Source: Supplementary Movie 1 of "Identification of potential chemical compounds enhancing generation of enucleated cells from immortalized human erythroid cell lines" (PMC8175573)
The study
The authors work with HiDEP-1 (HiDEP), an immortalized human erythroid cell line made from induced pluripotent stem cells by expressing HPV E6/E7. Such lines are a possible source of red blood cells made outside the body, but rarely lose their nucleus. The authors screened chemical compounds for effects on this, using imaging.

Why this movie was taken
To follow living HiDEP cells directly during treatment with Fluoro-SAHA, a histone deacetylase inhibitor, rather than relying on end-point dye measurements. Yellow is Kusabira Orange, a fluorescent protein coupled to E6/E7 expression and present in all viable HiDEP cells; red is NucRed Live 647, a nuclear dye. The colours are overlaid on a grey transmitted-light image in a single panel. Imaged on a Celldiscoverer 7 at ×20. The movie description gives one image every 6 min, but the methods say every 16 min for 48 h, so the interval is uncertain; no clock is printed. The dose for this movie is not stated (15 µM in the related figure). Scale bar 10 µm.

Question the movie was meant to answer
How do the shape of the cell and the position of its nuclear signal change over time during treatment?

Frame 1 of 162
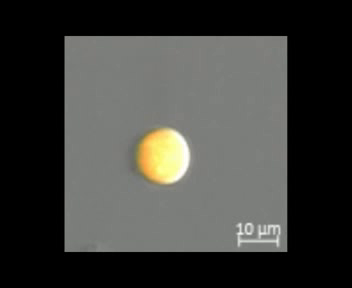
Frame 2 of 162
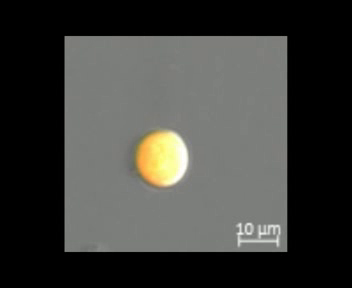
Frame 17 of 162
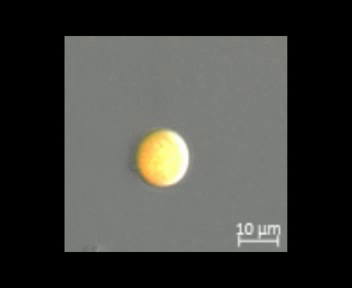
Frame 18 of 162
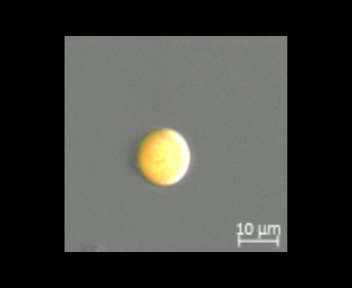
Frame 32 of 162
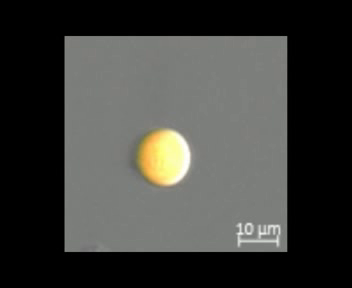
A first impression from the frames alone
Possible alternative route: one-sided or failed mitosis, with the furrow cutting beside unsegregated chromatin. Seen: the cell is a smooth, unusually regular sphere for about 1.5 h (6 min interval) or 4 h (16 min), and no nuclear boundary can be read. It then elongates, gains a waist and divides into two near-equal bodies, all within two intervals. That sequence and geometry resemble mitotic rounding followed by cytokinesis, except that NucRed goes to one side. Established: E6/E7 weaken cell-cycle checkpoints, and deacetylase inhibitors can disturb chromosome segregation in other cells. Inference: the anucleate body may be a chromosome-free daughter, and so not a product of erythroid maturation. The broad, mottled NucRed could then be unsegregated or re-formed chromatin. An end-point dye count would probably score this as enucleation.

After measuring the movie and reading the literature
Cell sheds nucleus; failed-division evidence is lacking
One drug-treated red-cell precursor pinches into a nucleus-bearing part and a smaller nucleus-free part, but its round shape, hidden nucleus and near-equal parts do not show that a cell division failed, because the picture is too saturated to tell and a large whole nucleus explains the same views.

First, what is missing: no spindle, nuclear-envelope, DNA-content or CDK1 test exists for this cell, and the clipped overlay cannot supply one. What follows concerns one event.

The first reader proposed that this HiDEP cell rounded up for mitosis, failed to segregate its chromosomes and cut off an empty daughter. The shapes are confirmed; the mitotic reading is not supported.

Seen. New images arrive about every five file frames, so the sphere spans about 16 captures and its start is unseen. The cell, about 12.7 µm wide, is waisted at frame 78 and two bodies at 83. The dye-rich body is larger in 15 of 15 measurements, 54-65% of volume, though inscribed discs are equal at frame 101. At the waist the dye is already absent from one end and continuous over the rest. KuO is about equal in both.

Why the clues do not show mitosis. The missing nuclear outline is clipping: 59-66% of red pixels are at or near saturation, and red excess shows only on the unclipped side. Plate and intact nucleus would look alike. Roundness is ordinary: Movie 2's cell starts round, and the Fig. 3a neighbour stays round and undivided for 96 min.

The best outside evidence is Fig. 3a, one other cell under the same drug. In 3 of 3 frames before its split it has one compact rounded nucleus, roughly 10.5 µm in a 13 µm cell by eye; this then leaves with some KuO. By inference, a similar nucleus would explain Movie 1's 10-11 µm body without mitosis. Against that, Movie 1 shows red along its whole left rim before the split, with no clear cytoplasmic rim.

Other movie and death. Movie 2 (0 of 1) has no single furrow and sheds several pieces. Movie 1's nucleated body later swells and loses KuO. A pan-caspase inhibitor lowers the drug's enucleated fraction (Fig. 4f), so caspase-linked blebbing is the stronger rival.

Known work. The paper calls this standard enucleation and reports a weak mitotic-spindle gene-set enrichment. The nearest paper opened, PMC9289712, has failed mitosis first and enucleation later, as separate steps. Only the untested idea that the furrow is itself a failed division would be new.

Judgement: expulsion of an interphase nucleus, about 70%; caspase-linked blebbing or injury, 20%; failed mitosis, 8%; others, 2%. To decide: unmerged NucRed with histone, lamin and tubulin markers at one-minute spacing, DNA content, and a CDK1 block.

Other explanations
(a) Caspase-linked blebbing or injury with the nucleus left behind: about 20%. For: the paper's pan-caspase inhibitor QVD-OPH lowers the Fluoro-SAHA enucleated fraction, about 7.4% to 4.3% (read by eye), p=0.0074 or 0.0005 by the bracket drawn, n=3 (Fig. 4f); Movie 2 sheds pieces; in Movie 1 the nucleated body swells to 12.8 µm and its KuO proxy falls to 68 by frame 161. Against: caspase-3 activity rise is not significant (p=0.056); caspases also act in erythroid maturation; the Movie 1 split is one smooth furrow. It overlaps with the best explanation.
(b) One-sided or failed mitosis: about 8%. For: waist and neck like cytokinesis; HALLMARK_MITOTIC_SPINDLE enrichment, FDR 0.1197 (Fluoro-SAHA) and 0.1092 (M344), weak; HiDEP keep growing after making haemoglobin. Against: 0 of 1 readable event looks mitotic before the split (Fig. 3a). Movie 1 itself cannot decide, as clipping hides a plate.
(c) Two overlapping cells, or an editing artefact: about 2% together. One body is stable for about 16 captures and the cadence is regular.

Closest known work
Nearest opened: PMC9289712 (passages read): mouse erythroblasts lacking CDK5RAP2 or centrosomes leave mitosis without chromosome segregation, become 4N, exit the cycle and then enucleate. Same: failed segregation and an anucleate product. Differs: the anucleate body comes later from a pseudo-G1/G0 cell, not from the failed division itself; different cause and species. Left as new: only the untested idea that the drug-induced furrow is itself the failed division.
PMC8175573 (source, opened): same event as standard enucleation.
PMC11529606 (review, passages read): enucleation is compared with, but distinct from, asymmetric division; follows cycle exit; takes minutes; pyrenocyte has a thin cytoplasm layer.
PMC7366696 (passages read) and PMC4701494 (passages read): enucleation shares features with cytokinesis but is not the same.
PMC4646491 (passages read): HDAC inhibitors block enucleation in mouse orthochromatic cells, the opposite effect.
PMC3606290 (passages read): origin of HiDEP.
PMC5240992 (not opened; search opening only).
No hit in searches 14-16, 21-23, 28-30 described HDAC-inhibitor failed mitosis making anucleate erythroid bodies.

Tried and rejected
Colour separation to see the nucleus before the split (R-G, G-B, blue as DIC): fails through red clipping, though R-G separates the bodies afterwards. Red crescent as nuclear position before the split: rejected, it follows the unclipped side; only unclipped rim bins were used. Roundness as mitotic rounding: rejected. Watershed merged the bodies at frame 116 and the script stopped in Movie 2; inscribed discs and a threshold sweep replaced it. A planned red-centroid measure never ran. Measurements against my reading: red along the whole left rim before the split, equal inscribed discs at frame 101, equal KuO, size share varying 54-65%, caspase dependence, mitotic-spindle gene set.

